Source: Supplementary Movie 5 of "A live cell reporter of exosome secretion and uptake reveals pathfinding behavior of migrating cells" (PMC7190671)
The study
The authors build a brighter, stably expressed live reporter of exosome secretion, pHluo_M153R-CD63, and use it to follow exosomes released by cultured cells and in living animals. CD63 is an exosome marker that is also found at the plasma membrane. The pH-sensitive GFP tag is dark in acidic multivesicular bodies and fluoresces at neutral pH, as outside the cell.

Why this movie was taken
On ordinary dishes it is hard to tell where under a migrating cell exosomes are released. Here HT1080 human fibrosarcoma cells expressing the reporter are on a fibronectin-coated dish with nanoscale ridges and grooves (each 800 nm wide, 600 nm deep), which makes deposits easier to track. Live confocal imaging, one frame per minute. Reporter signal is grey-white; coloured lines are software tracks of deposits, coloured by time since track start, from cyan (0, new) to magenta (about 3,600, unit not printed). Top panel, "Live Tracks"; bottom, "Full Tracks", all tracks of the movie overlaid. The tilted grid is a software overlay. Scale bars 10 µm.

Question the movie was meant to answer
Where, relative to a migrating cell, do new reporter deposits appear, and how much do they move afterwards?

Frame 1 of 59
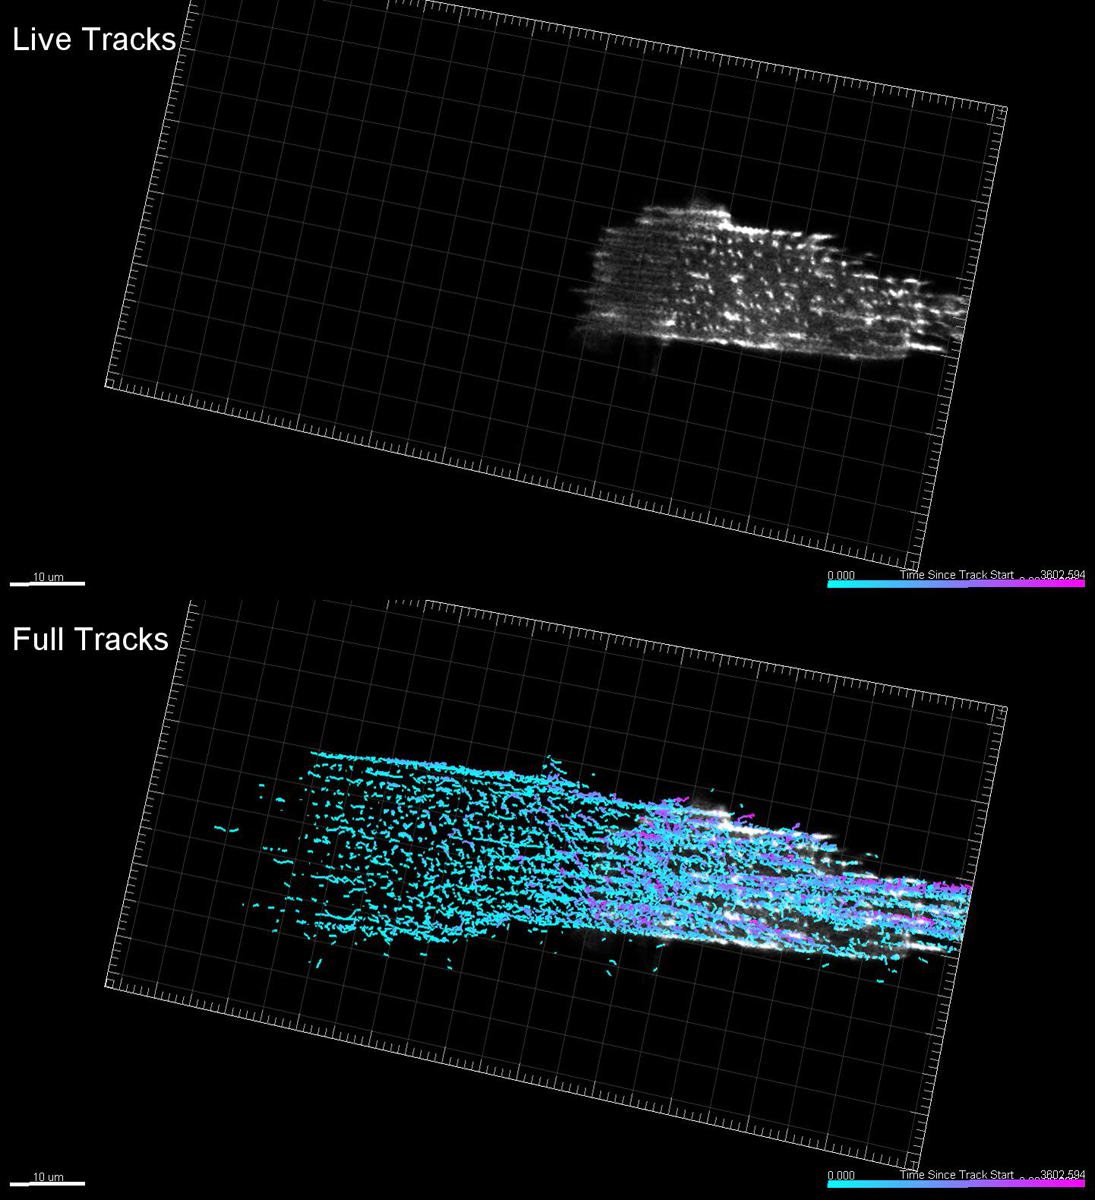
This HT1080 fibrosarcoma cell is crawling on fibronectin, which its integrins grip while actin pushes the front forward. It also makes exosomes inside acidic multivesicular bodies, where the pHluo_M153R-CD63 tag stays dark. When such a body fuses with the plasma membrane, its vesicles meet neutral medium and light up. CD63 in the plasma membrane is also exposed to that medium, so it outlines the cell, and a bright spot alone does not prove exosome release. The test is whether spots stay put on the substrate as the cell moves over and past them.

The cell is already polarised and stretched along the ridges, roughly 50 µm of it in view, with its narrowing rear running out of the imaged area. Its broad front shows a dim, finely striped signal, probably membrane following the ridges and grooves. Discrete bright puncta begin about 10 µm behind the leading edge and fill the underside behind it, lined up in rows toward the rear. They could be exosome deposits under the cell, membrane clusters or folds; one frame cannot separate these. The full-movie tracks reach some 40 µm beyond the present front, so the cell evidently advances that way, and most tracks are short, hinting at little displacement.

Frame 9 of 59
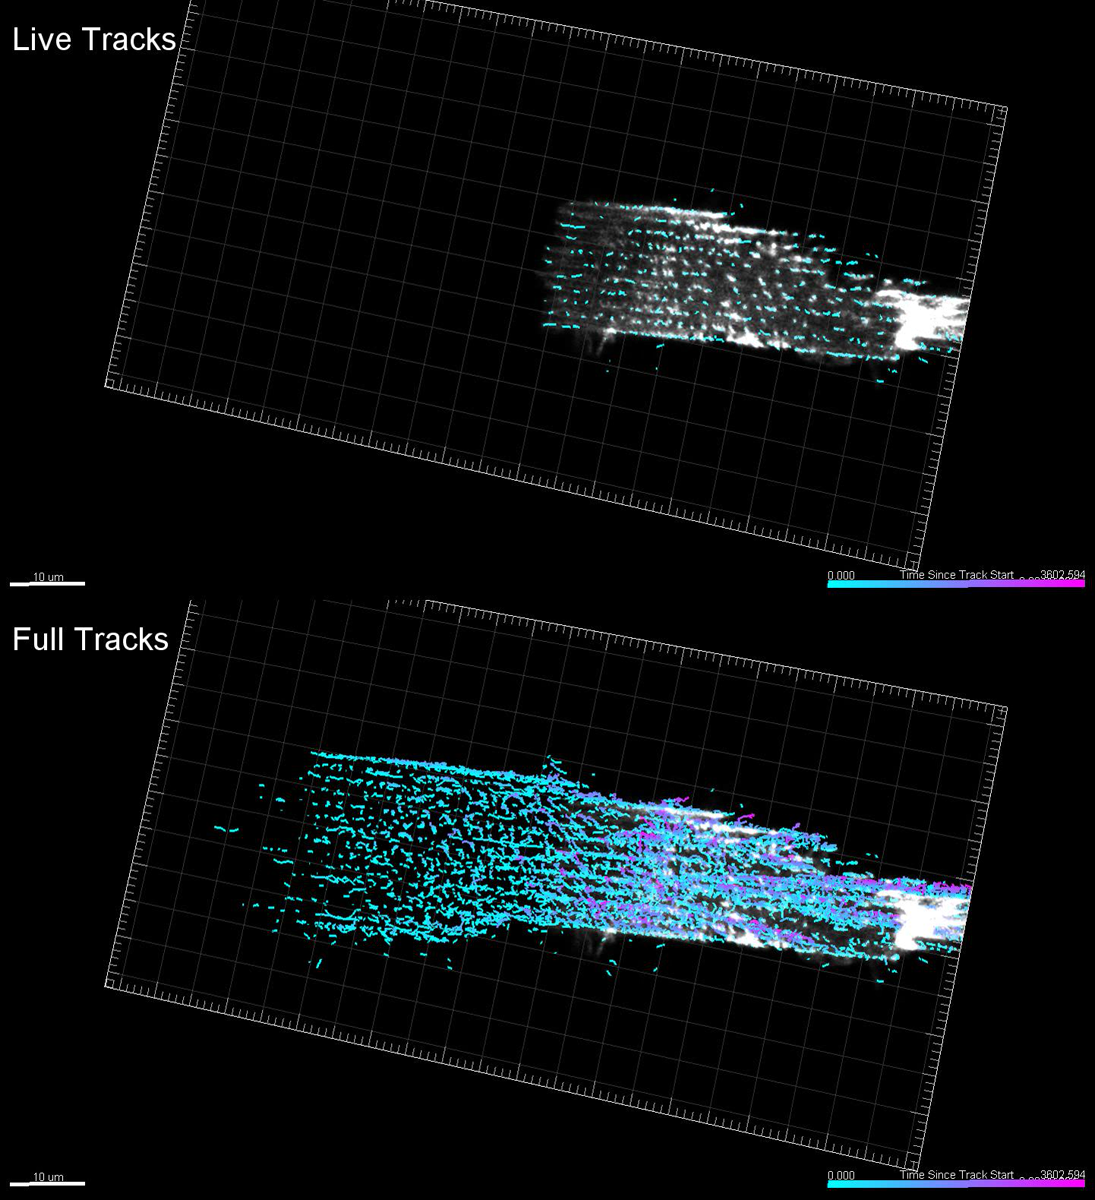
The cell is crawling forward along the ridges, its front gaining roughly 6 µm in 8 minutes, most likely by actin-driven protrusion. The upper corner of the front advanced most, squaring off the edge. The new front remains dim and striped, while puncta are filling in ground behind it that was smooth at the start. New tracks therefore begin in two places: a few right at the leading edge, and many beneath the cell from about 7 µm behind it, with almost none between. The second zone fits multivesicular bodies fusing with the underside there, though CD63 clusters or membrane folding would look similar.

Most puncta tracks under the cell body stay within 1–2 µm while the front moves on, as expected of material held by the substrate. Longer tracks at the leading edge run along the ridges and grow forward with it, so they probably follow advancing membrane tips instead.

At the rear, separate bright strands have merged into an intense mass whose forward limit barely moves. The cell is probably gathering folded membrane there as its tail retracts; exosome release could add to it, but brightness alone cannot show that.

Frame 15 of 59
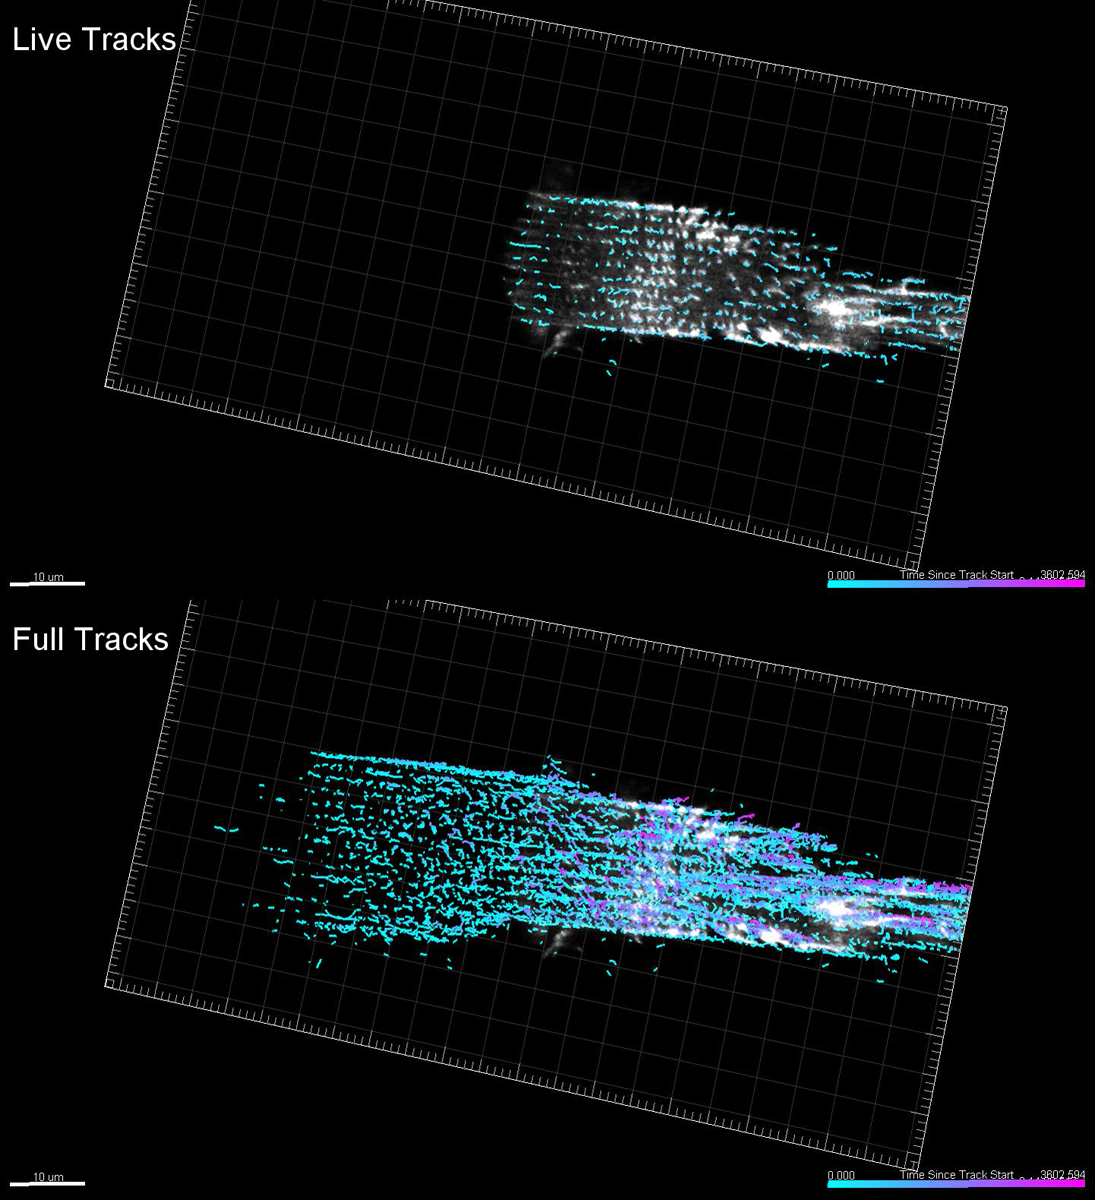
The cell is now pulling its rear in. The intense CD63-bright mass, whose forward limit earlier held nearly still, has moved about 10 µm forward in 6 minutes while shrinking and dimming, and the front has gained only about 4–5 µm. Because it moves with the cell, most of this mass is probably bunched membrane drawn in as rear adhesions release under actomyosin contraction, rather than exosomes fixed to the dish. It leaves separate bright lines along the ridges behind it. These could be retraction fibres still joined to the cell or material left on the substrate; later detachment would help tell them apart.

Under the cell body, a band of regularly spaced puncta has brightened almost in place, so the front is now roughly 18 µm ahead of it instead of 14. Many of the longest-lived full-movie tracks lie there too, which strengthens the case for substrate-held spots. Gradual brightening could mean repeated exosome release or CD63-rich membrane gathering on the topography.

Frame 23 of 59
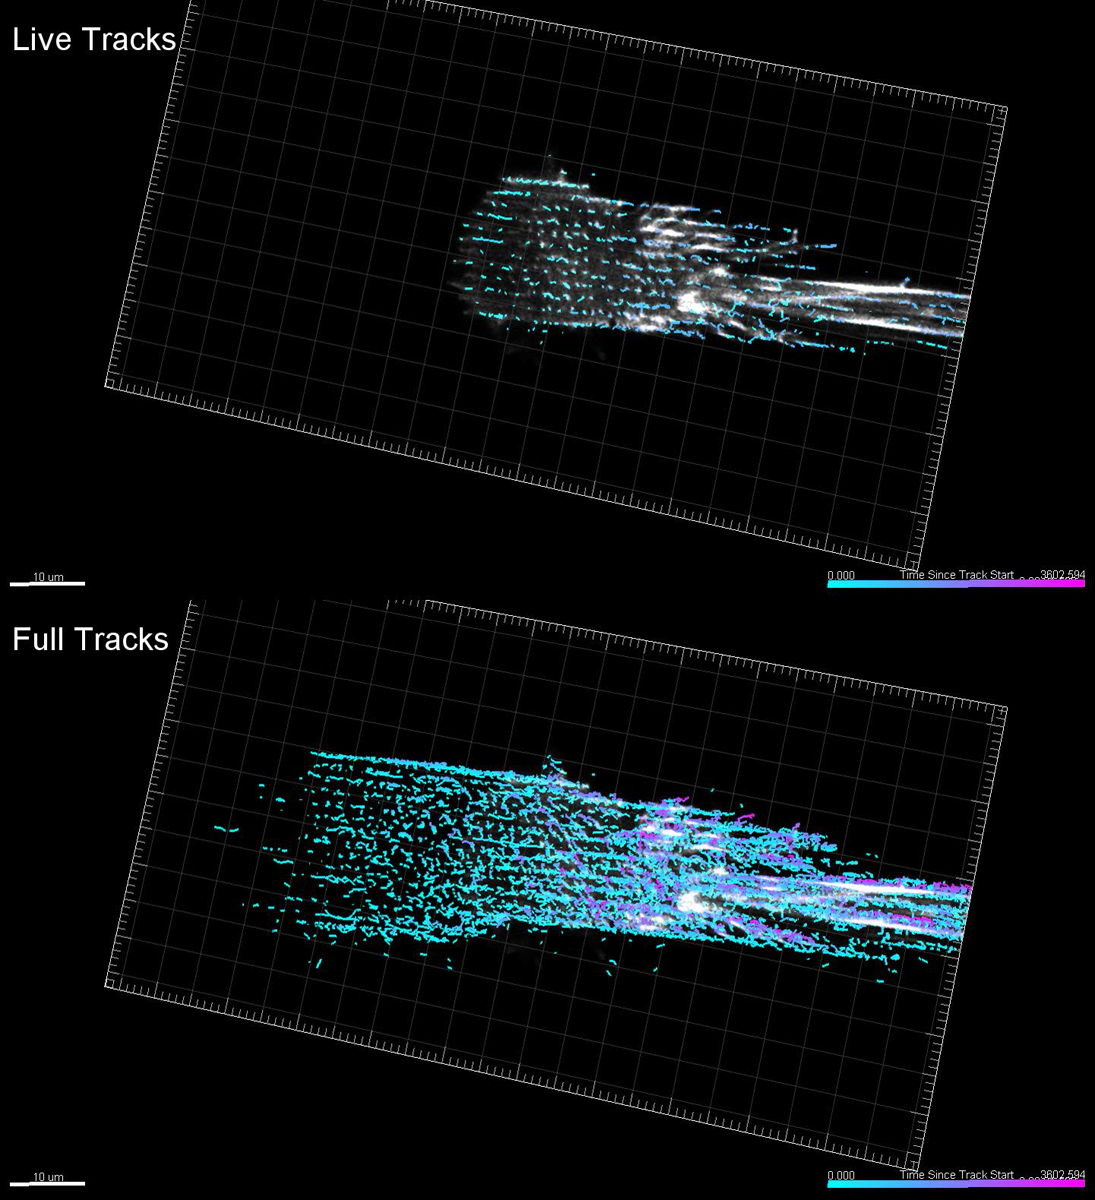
The rear is now outrunning the front: the cell's bright rear mass moves roughly 18–20 µm forward in 8 minutes while the leading edge gains about 6–7 µm, so the cell body shortens. About two-thirds of that surge comes in the first 4 minutes, and rear adhesions are probably releasing under actomyosin contraction. The mass and the tail behind it flare during the surge, then the tail loses more than half its brightness within 4 minutes before starting to recover. Lasting deposits should not dim like that, so the flare was probably bunched membrane being paid out. The front rounds and widens slightly onto neighbouring ridges, with few bright spots near its edge.

As the body retreats, it leaves straight, CD63-bright strands along the ridges, most of them still reaching back from the rear mass, as retraction fibres under tension would. To either side, short rows of signal stay roughly where they were while the cell margin withdraws past them. Their tracks are ageing, which is the best evidence so far for material held by the substrate, though thin fibres could still connect it to the cell. A track line stays drawn for some minutes after its spot is lost, so a line alone is not a surviving deposit.

The band of puncta that had brightened has since faded, and signal at the rear margin has drawn into streaks. Some of that earlier brightness was therefore probably transient membrane gathering rather than lasting exosome deposits.

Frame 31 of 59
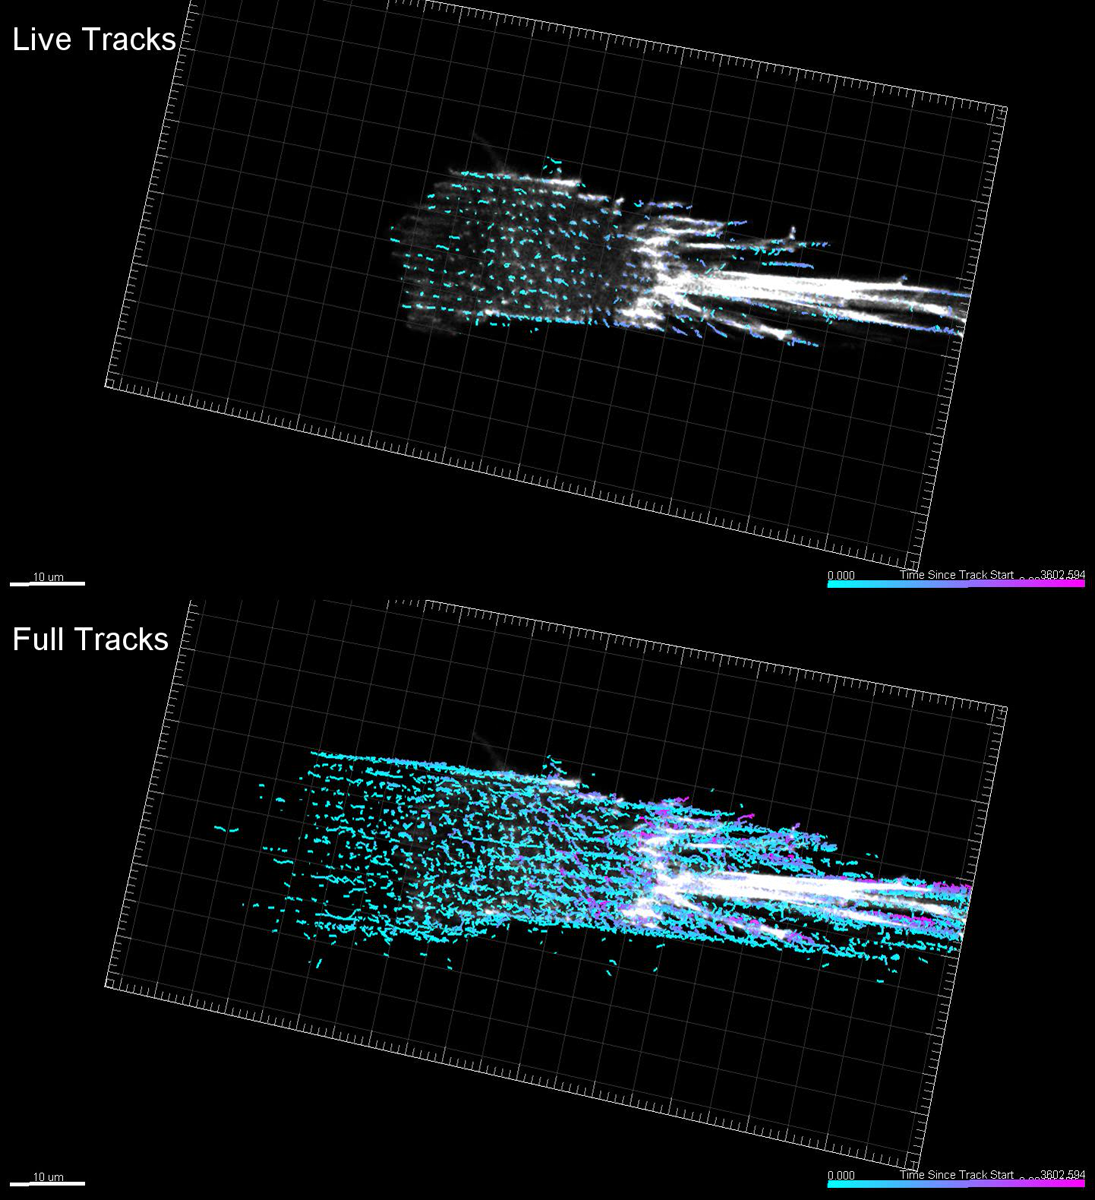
The leading edge is now outpacing the rear: the front gains about 8 µm in 8 minutes, while the rear margin advances about 5 µm at its centre, mostly in the first 4 minutes, and hardly at all toward its flanks. The cell body therefore lengthens slightly again. The rear is probably held by remaining adhesions, and its membrane has drawn into a concave, CD63-bright margin from which the strands fan out.

The tail strands brighten and thicken into a nearly continuous bundle, while the body does not brighten. Membrane gathering as neighbouring fibres zip together could explain this, as could exosome release. The side strands keep their outer tips nearly in place as the body advances, yet still join the rear margin, which suits anchored retraction fibres better than detached deposits.

Under the cell, the zone of puncta shifts forward with the front, although individual tracks remain short. New spots therefore seem to form ahead as older ones dim, leaving a darker zone before the rear margin that still carries ageing tracks. Substrate-held deposits might persist there faintly, but many puncta probably mark transient contacts or membrane clusters.

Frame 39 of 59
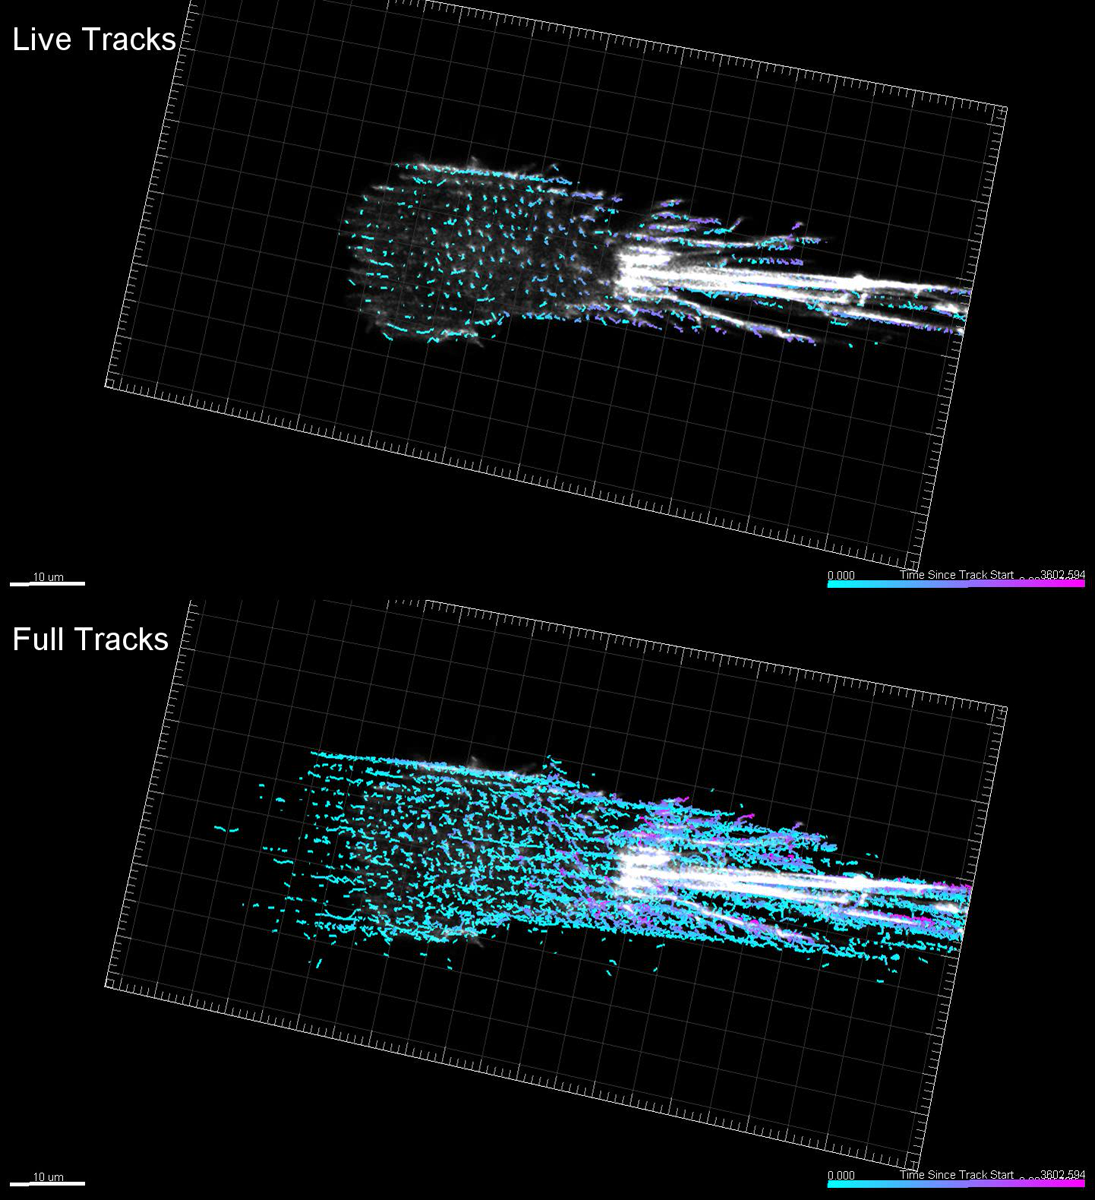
The cell is drawing its rear into a narrower neck as its front spreads. The concave rear margin has gathered into a compact CD63-bright block at the tail's root and moved about 4 µm forward, while the leading edge gained about 6 µm and bulged sideways into a rounded fan. Actomyosin contraction as lateral adhesions weaken is the likely cause, and the bright block is probably compressed membrane, perhaps with some exosome release.

This narrowing leaves more side signal outside the body. Several upper strands no longer visibly join the bright rear, yet their outer ends stay nearly in place and their tracks keep ageing. Those ends therefore look held by the ridges, and detached remnants are now plausible beside anchored retraction fibres, though thin links could be too dim to see.

Under the body, short tracks now extend close to the new front, but the puncta dim and brighten without leaving one lasting bright band. Only those that persist once uncovered can count strongly as deposits.

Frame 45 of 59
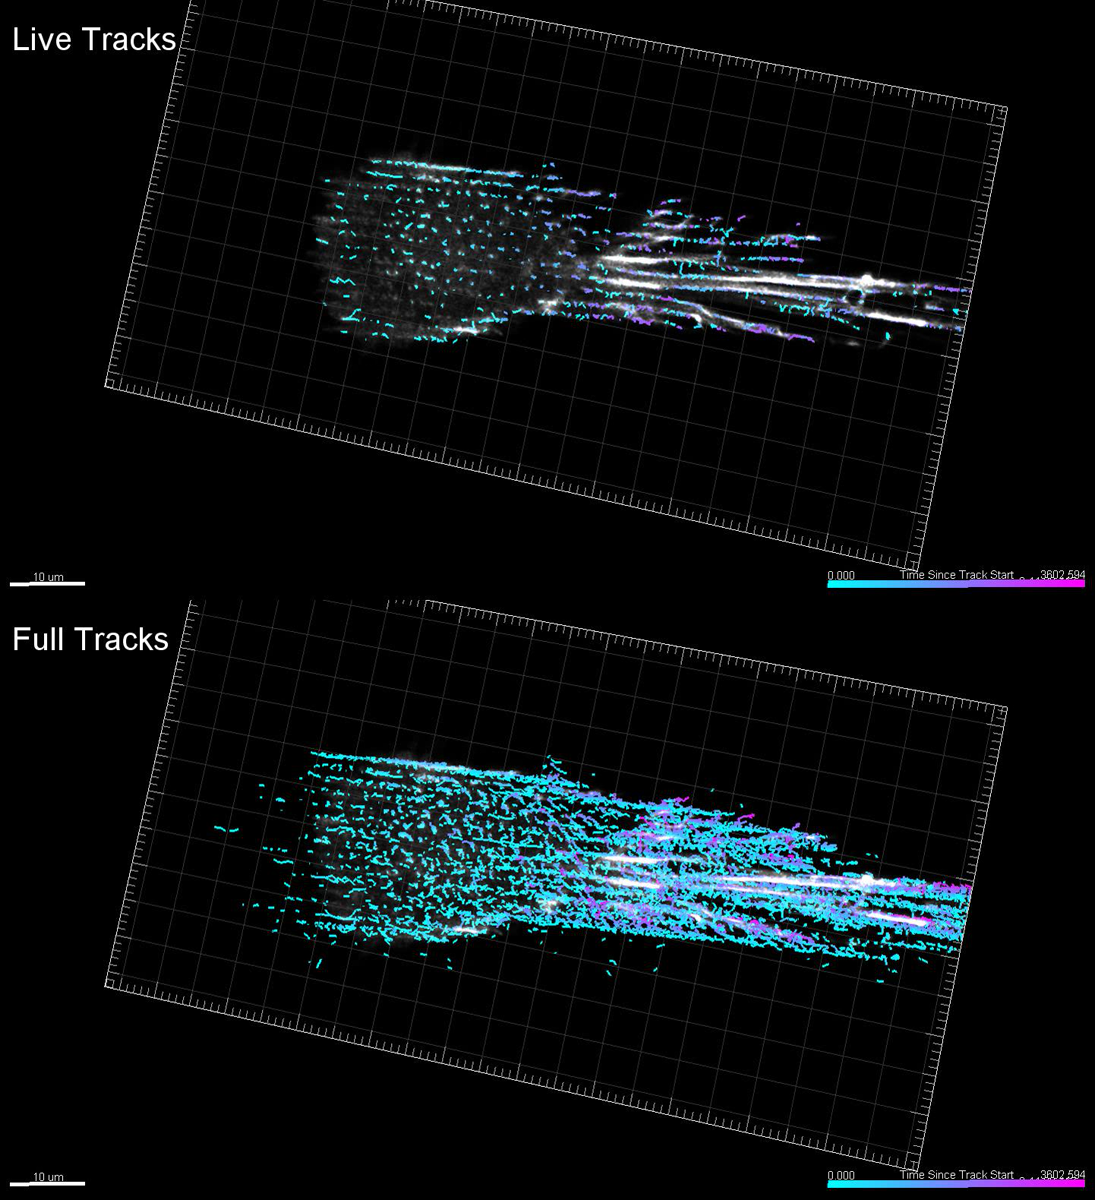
The cell is letting its bunched rear come apart: within 6 minutes the compact CD63-bright block at the tail's root dims, mostly in the first few minutes, and resolves into separate strands along the ridges. The thick tail bundle thins too, and its farthest stretch fades. Lasting deposits alone should not vanish this fast, so much of that brightness was probably folded membrane that has since spread, lifted out of the focal plane or been taken up into acidic compartments. The side strands and the cell body keep their brightness, which argues against a simple loss of focus.

The front gains about 4 µm and flattens, while the bright strand roots shift forward only 2–3 µm. The lowest side strand kinks and throws out a short curled branch, and a small loop opens between tail strands, so some fibres are probably losing tension. Side strands keep their outer ends within about a micrometre, and their tracks age further. Some tail signal now survives as isolated bright segments, which makes substrate-held remnants more plausible, though broken fibres and exosome deposits still look alike. Short, young tracks continue beneath the advancing front.

